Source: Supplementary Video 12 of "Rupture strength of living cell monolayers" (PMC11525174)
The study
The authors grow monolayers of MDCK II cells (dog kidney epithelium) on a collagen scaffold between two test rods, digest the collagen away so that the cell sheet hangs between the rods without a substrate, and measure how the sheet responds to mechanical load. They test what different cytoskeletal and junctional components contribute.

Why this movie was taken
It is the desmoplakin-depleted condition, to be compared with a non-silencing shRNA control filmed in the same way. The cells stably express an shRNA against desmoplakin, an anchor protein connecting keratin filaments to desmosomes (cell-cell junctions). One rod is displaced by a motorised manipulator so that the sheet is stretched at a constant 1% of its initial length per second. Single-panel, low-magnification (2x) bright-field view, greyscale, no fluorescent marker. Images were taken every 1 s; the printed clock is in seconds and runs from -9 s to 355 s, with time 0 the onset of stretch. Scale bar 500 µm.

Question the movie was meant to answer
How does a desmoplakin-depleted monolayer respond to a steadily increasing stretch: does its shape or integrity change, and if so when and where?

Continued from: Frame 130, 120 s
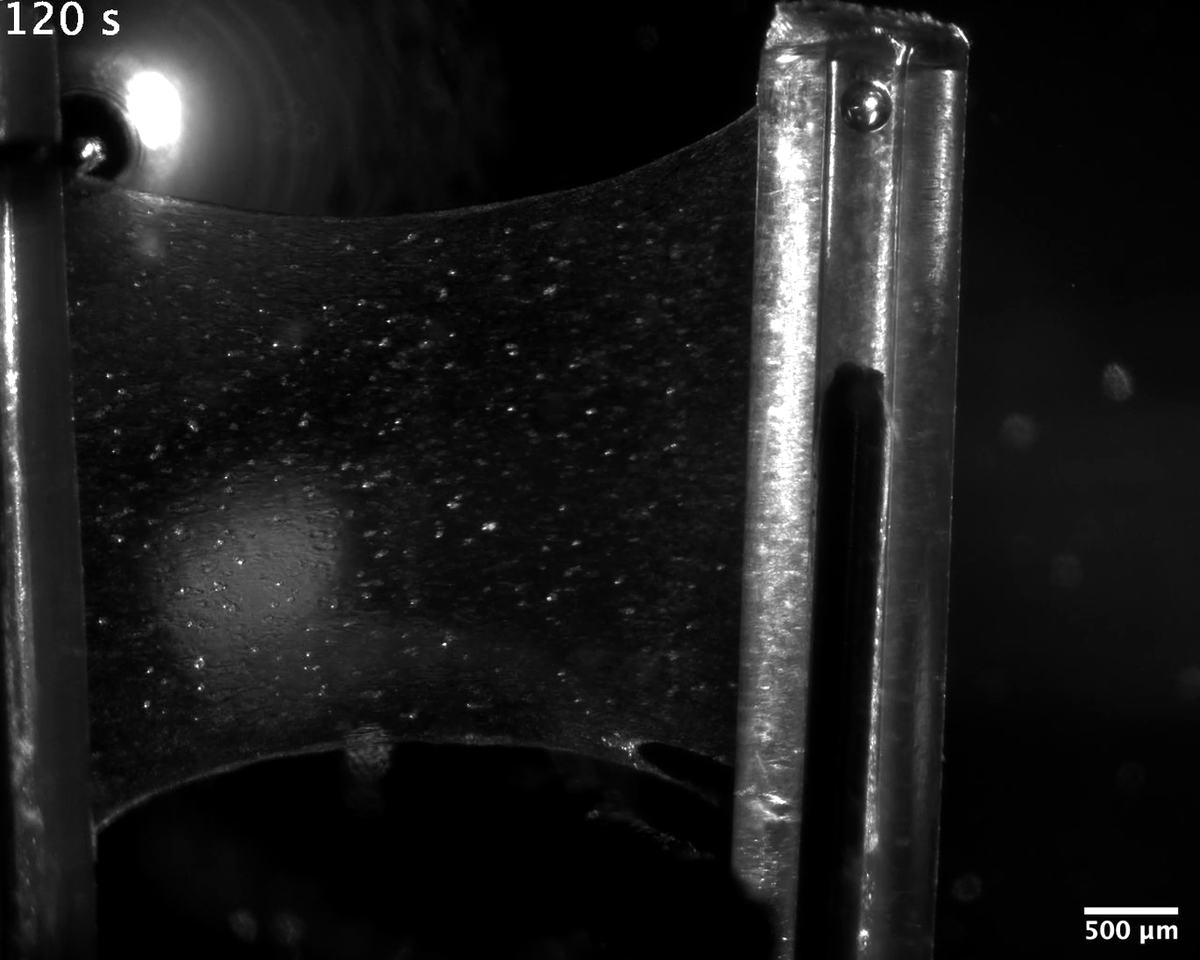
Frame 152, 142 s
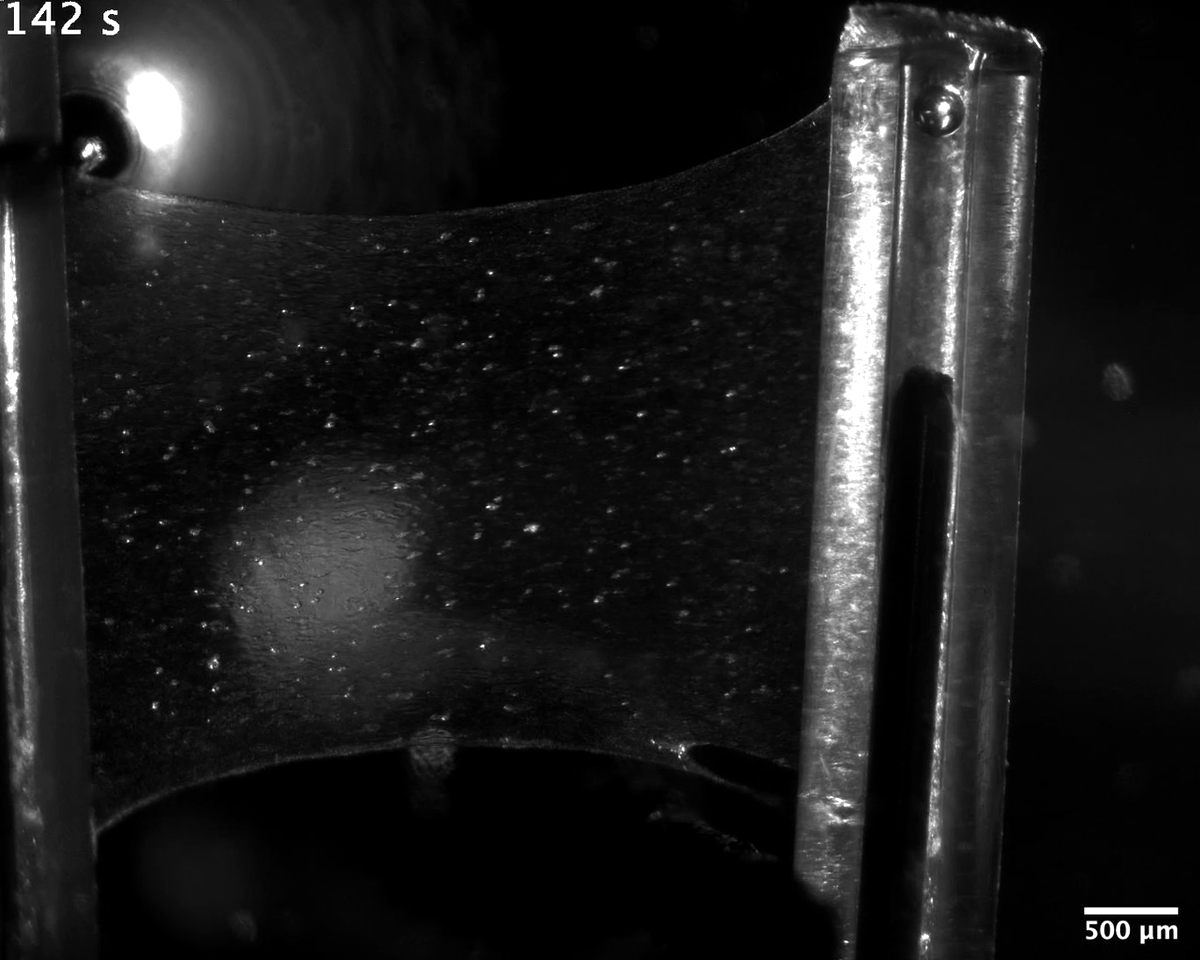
The depleted monolayer still extends without rupture, its gap now up by about 145% (3.6 to 3.95 mm). Its cells continue to share the load: a speck about 60% of the way across again moves about 60-65% as far as the rod, and cells in mid-sheet are now stretched to a little over twice their starting length. The waist holds at about 2.8 mm, so projected area grows nearly in step with length, and the cells are probably still flattening. Tissue still feeds out slowly at the fixed rod, which is why the gap has grown more than the cells.

The flaw lengthens by roughly 10-15%, against about 10% for the sheet. Since the start it has widened about 3.6-fold while the gap grew 2.4-fold, which is consistent with stress concentrating there. Its strand and inner tip hold, so it deforms rather than tears. Cohesion has therefore survived well beyond a doubling of length despite reduced keratin anchorage. Residual desmoplakin, adherens junctions and actomyosin could all contribute, and this movie cannot separate them.

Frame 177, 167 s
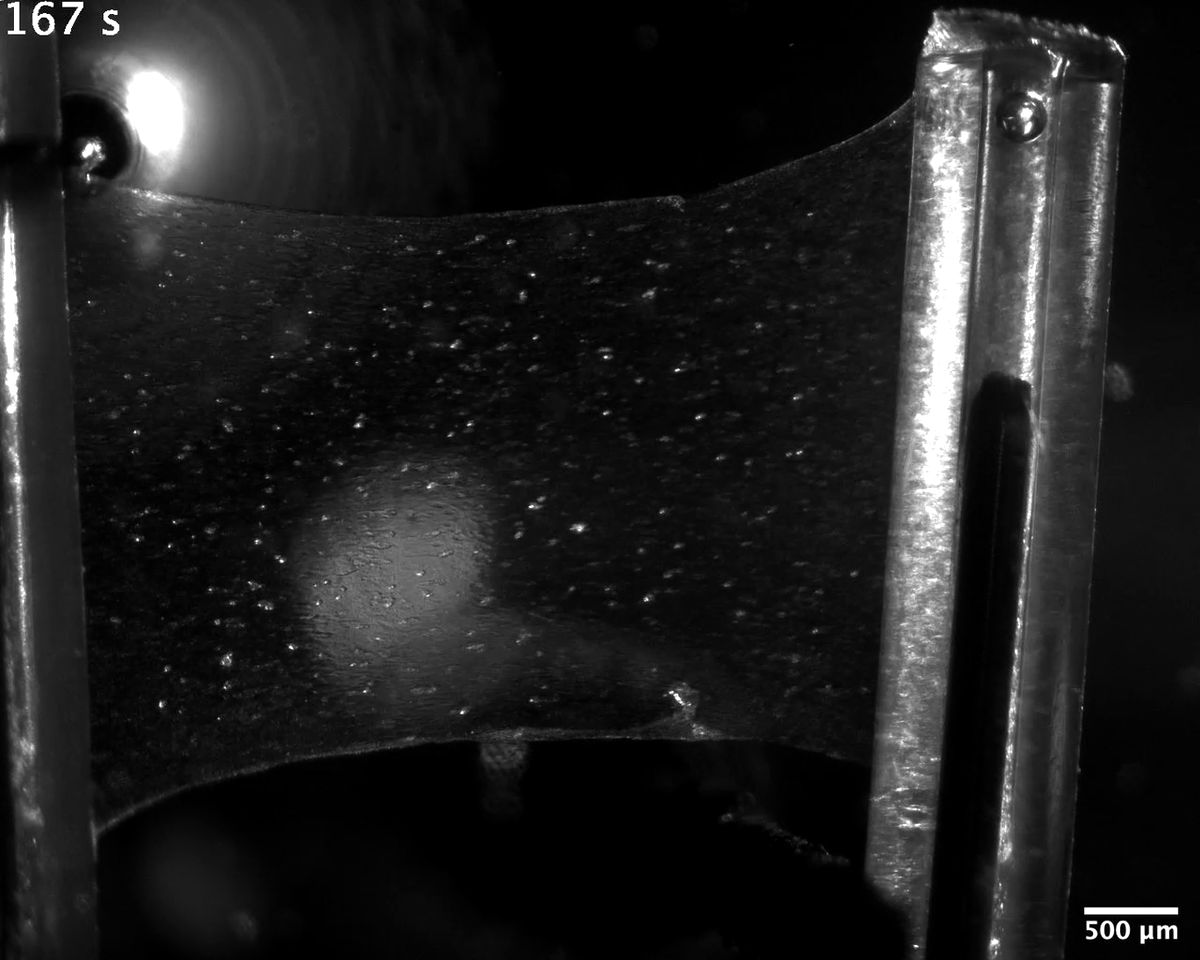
The depleted monolayer has its first failure. Between 151 and 152 s, at about 155% gap strain, the thin strand below the flaw parts. Its remnant recoils within that second and over the next few folds into a bright, crumpled tag against the sheet, showing that the strand was carrying tension. The flaw's inner border becomes the new free edge and lasts to 167 s without sending a crack inward, so the strand's share of the load has probably passed to the remaining cells.

A second weak point appears on the opposite free edge, about 70% of the way to the moving rod: a small flap lifts by about 160 s, a gap opens beside it by 163 s, and by 167 s a nick carries a bright tag. This is probably an early tear where marginal cells have separated. The moving rod swivels slightly as it travels, so the gap at this margin has grown by about 170%, against 155% at the other, which may favour failure here.

The bulk remains continuous (gap 3.95 to 4.35 mm), with evenly spreading specks and an almost unchanged waist. Cells in mid-sheet are stretched about 2.3-fold. Failure thus begins at margins, where cells have fewer neighbours to share load. Weakened keratin anchorage may contribute, but the pre-existing flaw prevents attributing the first break to it.

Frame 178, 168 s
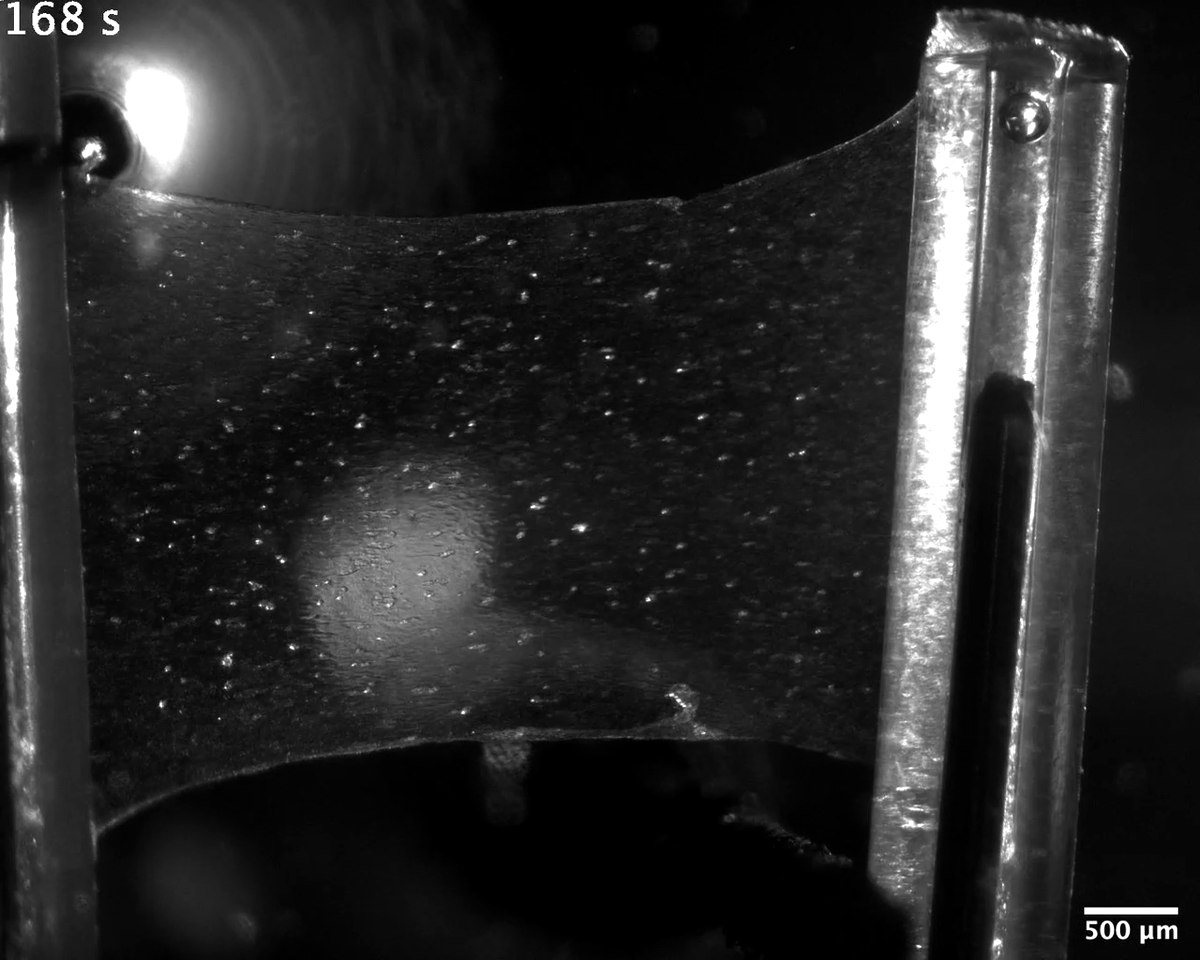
The depleted monolayer gains only about another 1% of strain in this second, and its bulk stays continuous. Specks advance by about 8 to 14 µm according to their distance from the fixed rod, against 16 µm for the moving rod, so cells away from the margins continue to share the extension.

The upper free edge behaves differently. At the nick, the bright tag stays put or slips back by a barely resolvable amount toward the fixed rod, while cells just beyond it advance with the rod. The gap between them therefore opens, probably because marginal tissue is recoiling as the small tear widens, supporting the earlier reading of cell separation. The whole image also brightens by about half here, so a crisper outline of the notch says nothing by itself. No crack yet runs inward from it. The collapsed remnant of the broken strand on the opposite edge also stays stable.

The remaining junctions still hold the tear at the margin. Weakened keratin anchorage could make the notch harder to contain, but one second cannot show this.

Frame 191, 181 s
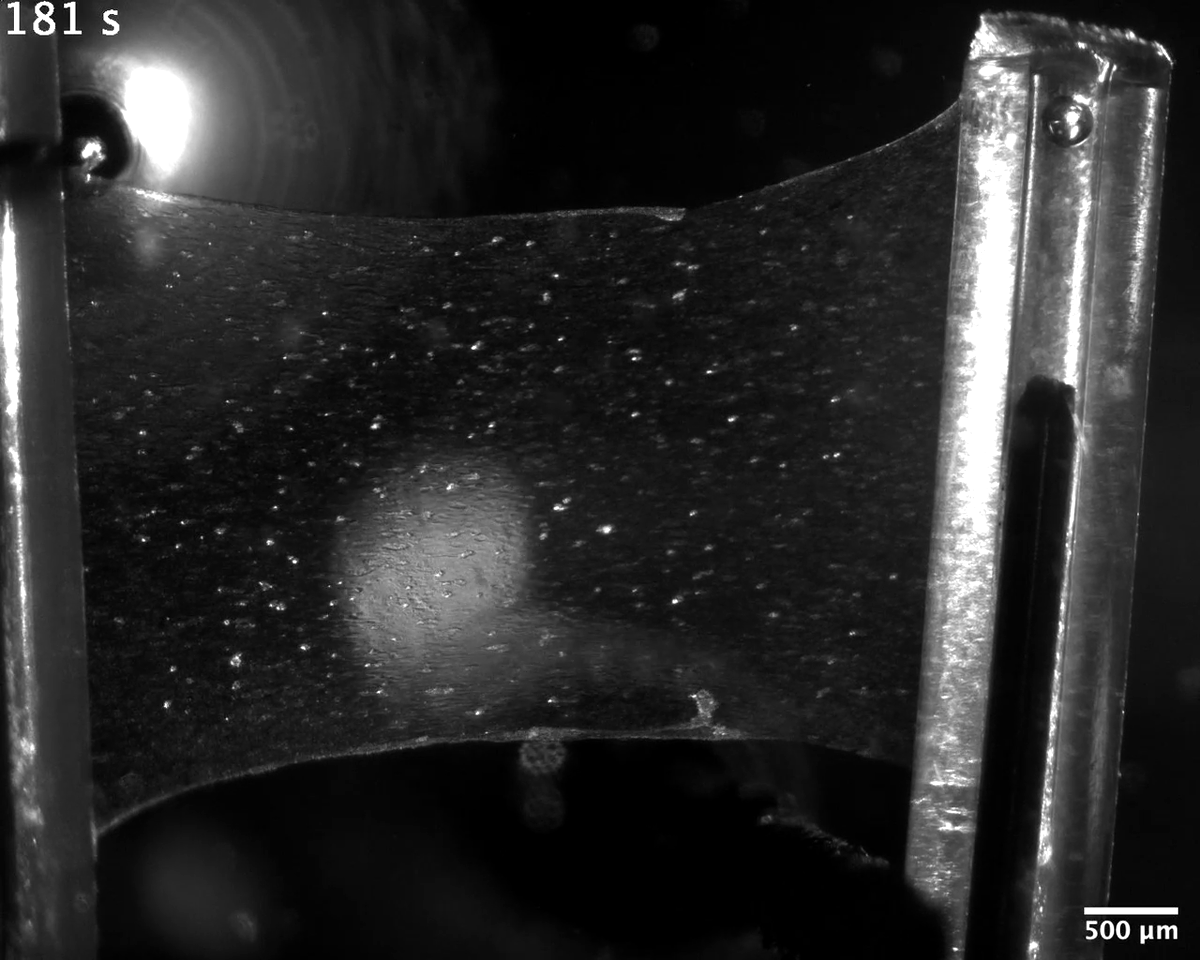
The depleted monolayer is now losing ground slowly at its upper margin while its bulk keeps stretching, the gap reaching roughly 185% strain (about 4.4 to 4.6 mm). The tag at the nick barely advances, by no more than about 20 µm where proportional stretch would carry it about 150 µm, and a notch opens beside it. The free edge there shifts inward by roughly 75 µm, gradually rather than in a jump. Marginal cells have probably separated and their fixed-rod side is recoiling along the edge and thickening into a narrow bright border, supporting the earlier reading of a tear.

The tear stays shallow. Its corner opens into a broad step, trimming the sheet locally by only about 3%, and no crack crosses the interior, where specks still move nearly in proportion to the rod. Cells just inside the margin are therefore taking over the lost cells' load. Stress should be higher at this corner, and weakened keratin anchorage could ease its growth, but this movie alone cannot show that. The broken strand's remnant on the opposite edge remains stable.

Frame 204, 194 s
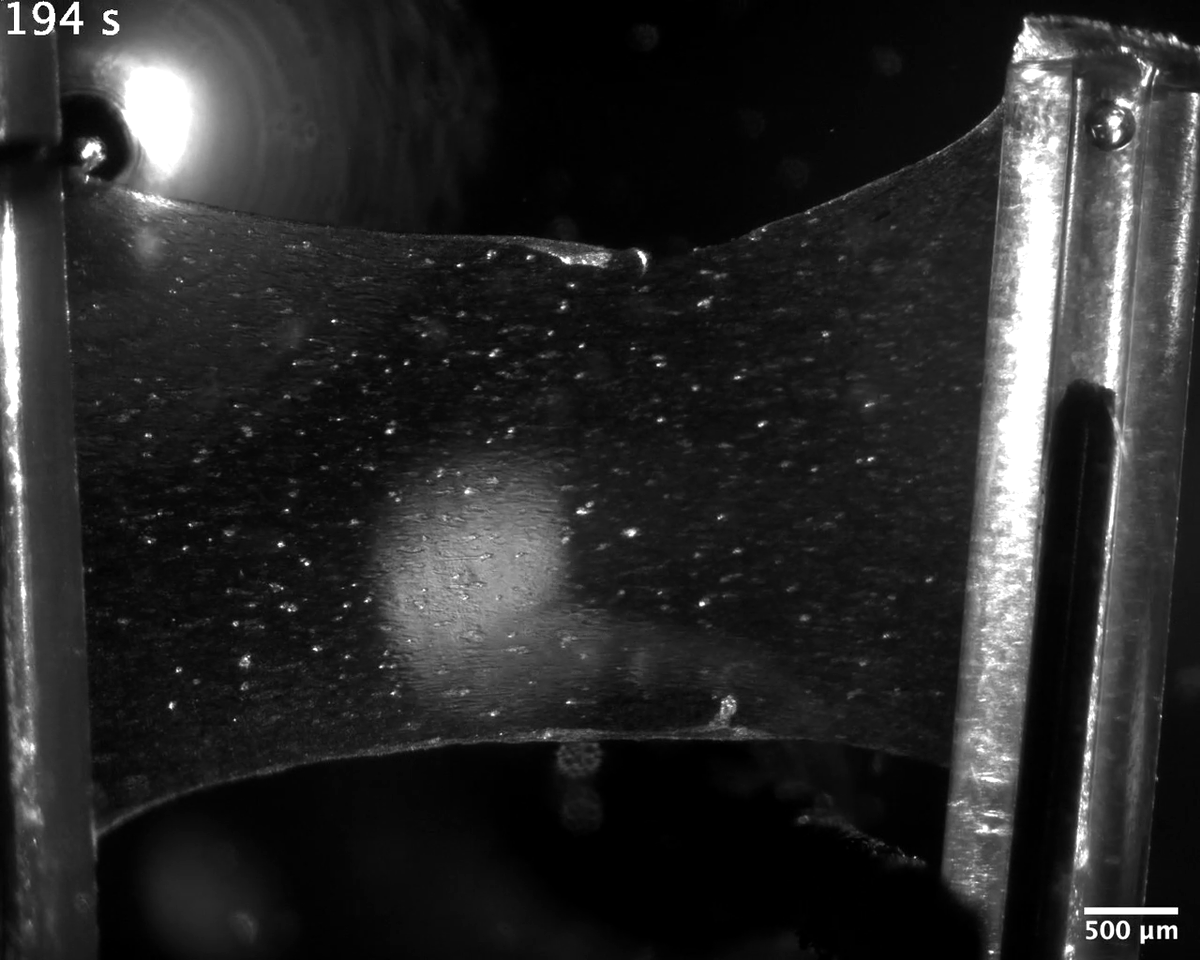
The depleted monolayer is now tearing in earnest at its upper margin, while the rest of the sheet still stretches to nearly three times its starting length (gap about 4.6 to 4.8 mm, roughly 195-200% strain). The tear advances in steps. Between 181 and about 185 s the tag snaps back some 250 µm toward the fixed rod and folds into a bright roll. It then nearly stalls until 192 s, before the notch deepens again and a second bright tag appears beside it. Each burst probably reflects junctions giving way and tensed marginal cells recoiling, and each pause the transfer of load to intact neighbours.

The notch now lies some 200 µm farther inward, narrowing the waist from about 2.75 to 2.5 mm and raising the average load on the remaining cells if total force is unchanged. Yet interior specks still move in proportion to the rod, and the opposite edge holds. Weak keratin anchorage may ease this junction-by-junction failure, but only the control can test that.

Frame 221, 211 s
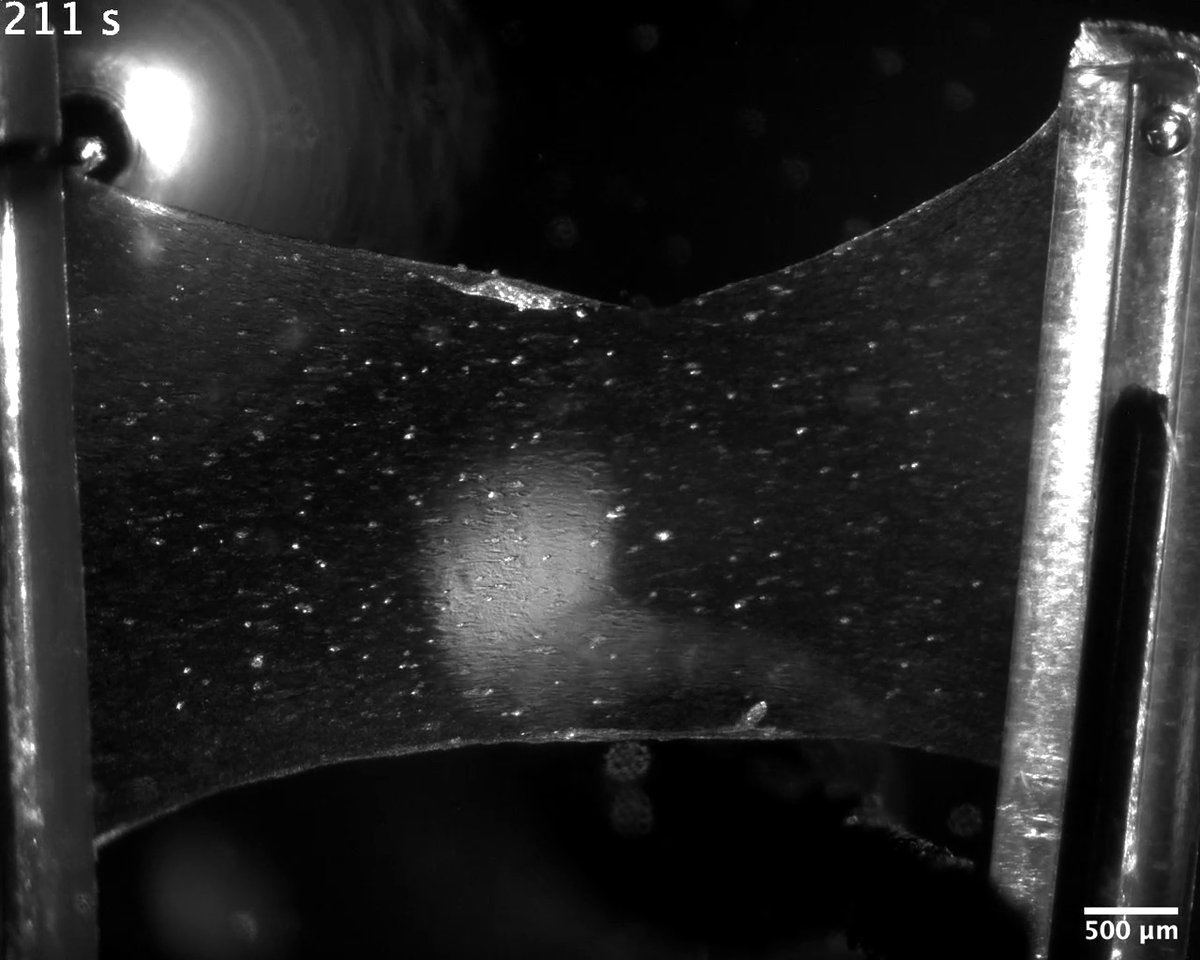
The depleted monolayer keeps losing cohesion at its upper margin while the interior, now at about 215% strain (gap roughly 4.8 to 5.05 mm), still extends intact. The tear deepens by about 250 µm, cutting the waist from 2.5 to 2.3 mm. Just over half of that comes by 200 s; then it creeps more slowly, rather than snapping across. Each loss probably passes load to the next row of cells, which holds briefly before its junctions also yield.

The two tags merge into a thicker bright roll whose inner end recoils some 300 µm toward the fixed rod, against the stretch, consistent with release of stored tension. The stepped notch becomes a broad, blunt V as both flanking edges retract, which should spread stress over more cells. Interior specks still move roughly in proportion, and the opposite edge holds. Weakened keratin anchorage could favour this progressive peeling, but the movie does not reveal whether junctions or cells themselves break.

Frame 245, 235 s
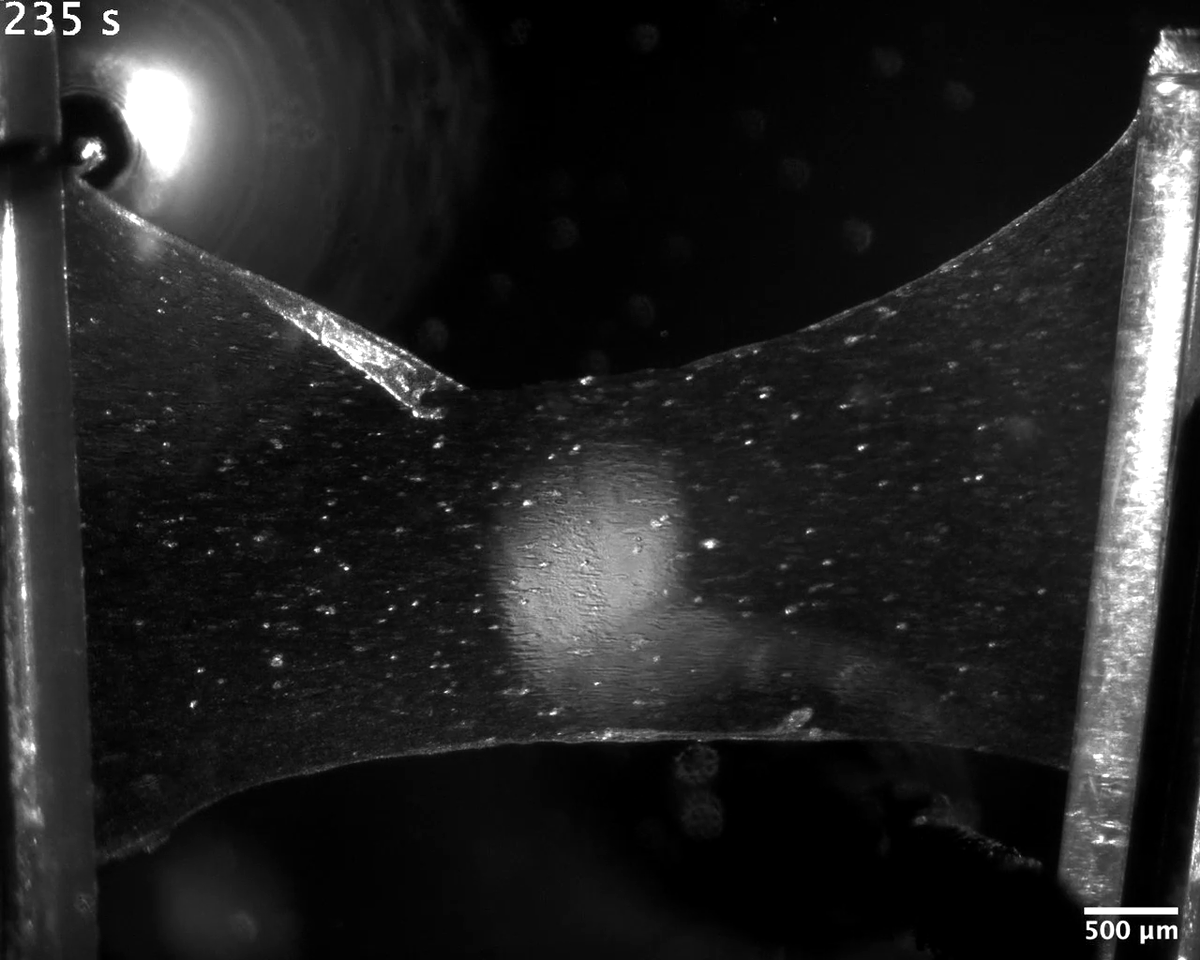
The depleted monolayer is now losing its load-bearing width faster than before. As the gap rises to about 240% strain (roughly 5.05 to 5.45 mm), the upper tear cuts the waist from 2.3 to about 1.9 mm. It again moves in bursts: it deepens quickly until about 219 s, slows until 231 s as a small gap opens behind a thin bridge at the notch, then drops again by 235 s. That bridge has parted, passing its load inward. The bright roll lengthens, and its inner tip recoils some 700 µm toward the fixed rod.

A second weak point appears at the lower margin beside the fixed rod. Between 212 and 213 s the taut, bright edge there suddenly gives way to a thick fold about 0.2 mm long, whose inner end then moves away from the rod while the edge's corner stays put. A few marginal cells have probably let go of the rod and bunched up, a small local detachment that does not spread here.

Specks near mid-sheet still follow the stretch, so the remaining cells stay coupled. Weakened keratin anchorage could favour this stepwise loss, but load per remaining width has probably risen too.

